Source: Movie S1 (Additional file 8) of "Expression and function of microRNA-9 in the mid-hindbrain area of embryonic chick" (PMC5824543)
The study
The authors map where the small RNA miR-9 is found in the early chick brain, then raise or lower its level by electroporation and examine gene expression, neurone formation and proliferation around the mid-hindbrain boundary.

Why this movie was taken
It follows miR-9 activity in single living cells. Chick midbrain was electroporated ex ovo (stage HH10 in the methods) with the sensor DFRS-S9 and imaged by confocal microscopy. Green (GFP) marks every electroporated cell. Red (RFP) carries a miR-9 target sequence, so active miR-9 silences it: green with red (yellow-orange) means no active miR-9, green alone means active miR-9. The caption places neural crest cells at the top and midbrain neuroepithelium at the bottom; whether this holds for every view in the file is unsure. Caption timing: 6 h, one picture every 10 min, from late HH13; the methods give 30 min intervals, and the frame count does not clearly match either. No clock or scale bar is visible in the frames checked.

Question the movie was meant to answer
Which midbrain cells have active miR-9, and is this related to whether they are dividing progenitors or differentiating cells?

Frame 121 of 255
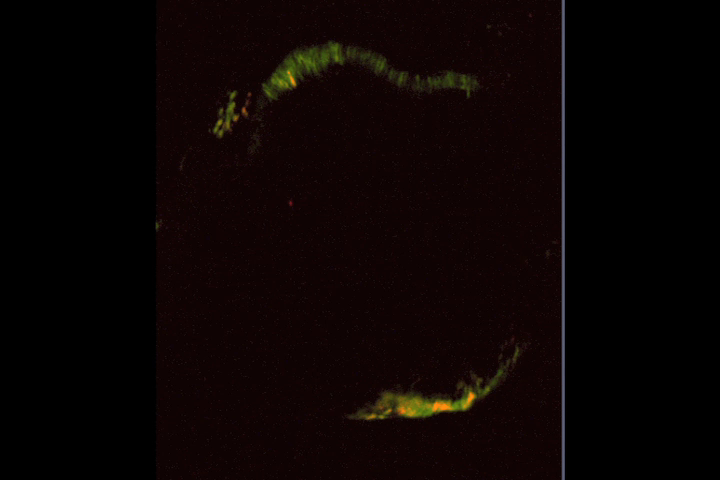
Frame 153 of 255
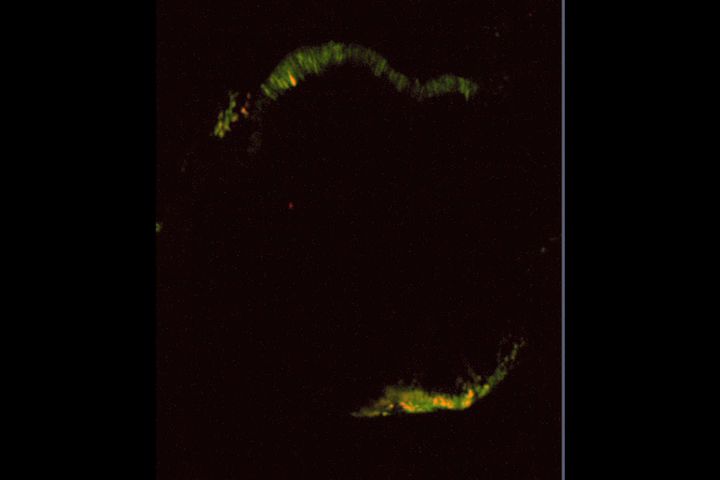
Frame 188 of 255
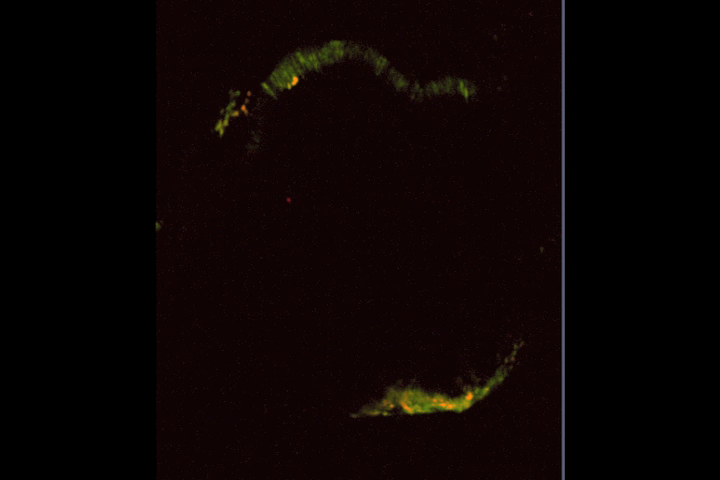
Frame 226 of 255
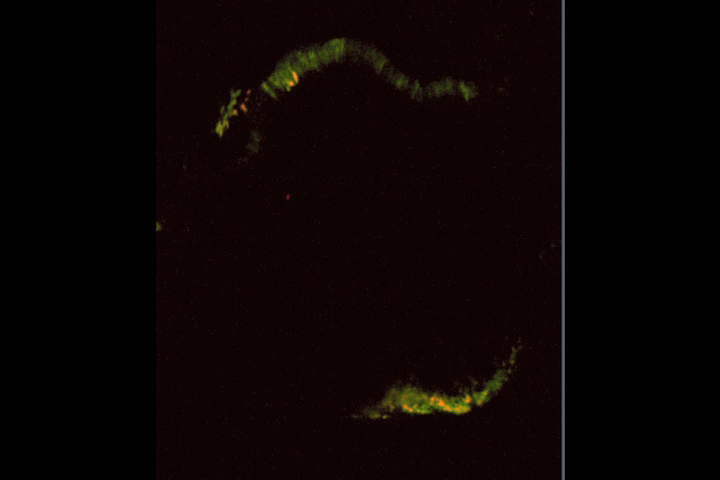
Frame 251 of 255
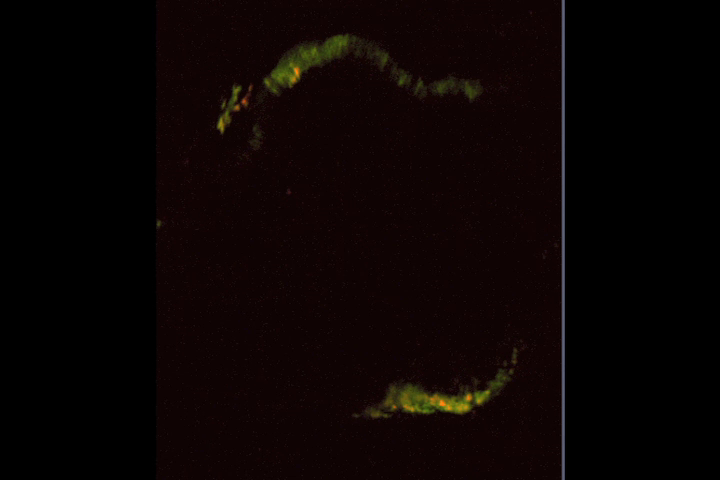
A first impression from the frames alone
RFP-retaining progenitor divides at the lumen and its two daughters behave differently. Frames: a radial streak becomes a rounded body at the inner edge, then a dumbbell, then two RFP-positive bodies. One becomes radial within a few pictures while the other stays compact beside its inner end until nearly the end. Established: chick neural daughters can leave the lumen at different speeds after mitosis. Inference: this is probably a division with unequal early daughter behaviour. Both inherit RFP, so the pair is a natural test of whether sisters later diverge in miR-9 activity. The movie ends before stable RFP could report such a split.

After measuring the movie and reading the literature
Sister brain cells regain shape differently after division
In one live chick midbrain, one red-labelled progenitor divides at the inner surface into two equally coloured sisters; in the single optical section filmed, one soon looks elongated again while the other looks compact, but neither measurably leaves the surface sooner.

This rests on one division in one movie. It cannot be tested in 3D, for fate, or in a second pair, and the one test of departure from the lumen came out against unequal departure.

The division itself is real. In the upper midbrain wall the strongest red-retaining cell is a radial streak, draws in to a round body at the inner surface (frames 163-170), forms a dumbbell (193) and becomes two bodies (200). At about 11 min per distinct picture, rounding to separation takes roughly 45-55 min.

The main threat was that the second body is a neighbour sliding into view. Colour answers it. The two bodies have red/green ratios of 1.47-1.69 and 1.50-1.63 through frame 245, after a mother of at least 1.7. Nowhere else in the measured upper wall, in six pictures, does any of 310-577 positions reach 1.3. A third, greener cell, missed by the first reader, touches the second daughter and is already there before the cleft. Total red is only loosely conserved and later rises, so it is weak support. In the last, blurred picture the ratios differ; I do not read that as biology.

In shape the sisters differ. Fit-free measurement gives 2.3-3.4 for one and 1.05-1.45 for the other in all five pictures from 215 to 245, but no clear difference in the three before. Focus declines from 230 onward. In position they do not differ: neither leads consistently, though the same measure detects the mother's approach. Since the second daughter could be tilted out of the section where the wall bends, and touches a neighbour that distorts its outline, I put a true 3D shape difference at about even odds. Cause is untested; a thin outward process on the radial sister hints at basal-process inheritance.

The paper prints this cell as Fig. 6b-g, with the unlike sisters in its last two panels, and uses it to argue that dividing progenitors lack miR-9. It nowhere uses the words daughter or sister. Fig. S1 supplies a control sensor in fixed tissue only.

Unequal early behaviour of sisters is known. In mouse cortex the daughter inheriting the basal process starts moving before its sibling; in chick spinal cord sister pairs have been followed to fate. What remains is a single chick midbrain example with a colour proof of kinship. It says nothing about later miR-9 divergence: the sensor ratios match while focus is usable. An ordinary event, mostly already shown by the authors.

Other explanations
1) B is a neighbour entering the plane: about 3%. Against: continuous dumbbell; 0 of 310-577 other wall positions per picture reach ratio 1.3, while B is 1.50-1.63. The genuine neighbour is a different colour and is followed separately. For: red is not strictly conserved.
2) B is equally radial but tilted out of the section: about 40%. For: one plane; B's fitted red axis is about 20 degrees against A's 70-76 at 215-238; wall bends here; both centres stay equally near the lumen. Against: compactness persists at steady focus and position, 215-230, which does not exclude tilt. Not testable here.
3) Overlap with the greener neighbour shapes B: about 10% as main cause. It does alter masks and green fits; the red core remains compact.
4) B differs by fate, or is light-damaged: about 5-10%, untestable.
5) Saturation or drift makes the two bodies: under 2%.

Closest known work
Nearest: PMC5931692 (passages opened). Mouse cortical sisters leave the subapical zone one after the other, the basal-process-inheriting daughter first. Same: unequal early behaviour of sisters after apical mitosis. Differs: mouse, 3D, departure measured; here chick midbrain, one pair, one plane, shape only, and no departure difference seen. What is left as new: one chick midbrain example with the sensor colour proving kinship. No new principle.
PMC12706016 (passages opened): chick spinal neuroepithelium, 58 sister pairs, unequal mitochondrial inheritance and fate; far stronger test of sister inequality in chick.
PMC3491994 (passages opened): mouse sisters asynchronous in cilium formation and Shh response.
Search openings only, not opened: PMC3361082, PMC5050025, PMC5945229, PMC4309187.
Source PMC5824543 (opened): Fig. 6 shows the pair without comment.

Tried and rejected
Neighbour entering the plane; saturation or drift as the source of two bodies; different departure from the lumen (not seen); an earlier sister pair for comparison (a greenish body, R/G about 0.9, bulges at the lumen in frames 35-65 but no resolved pair follows); fluorescence conservation as a kinship proof (too loose; colour used instead). The late spot at (290,65) is unsettled. Carrying the Fig. 6 scale bar over to the movie gives an implausibly large mitotic cell by rough estimate, so lengths stay in pixels.

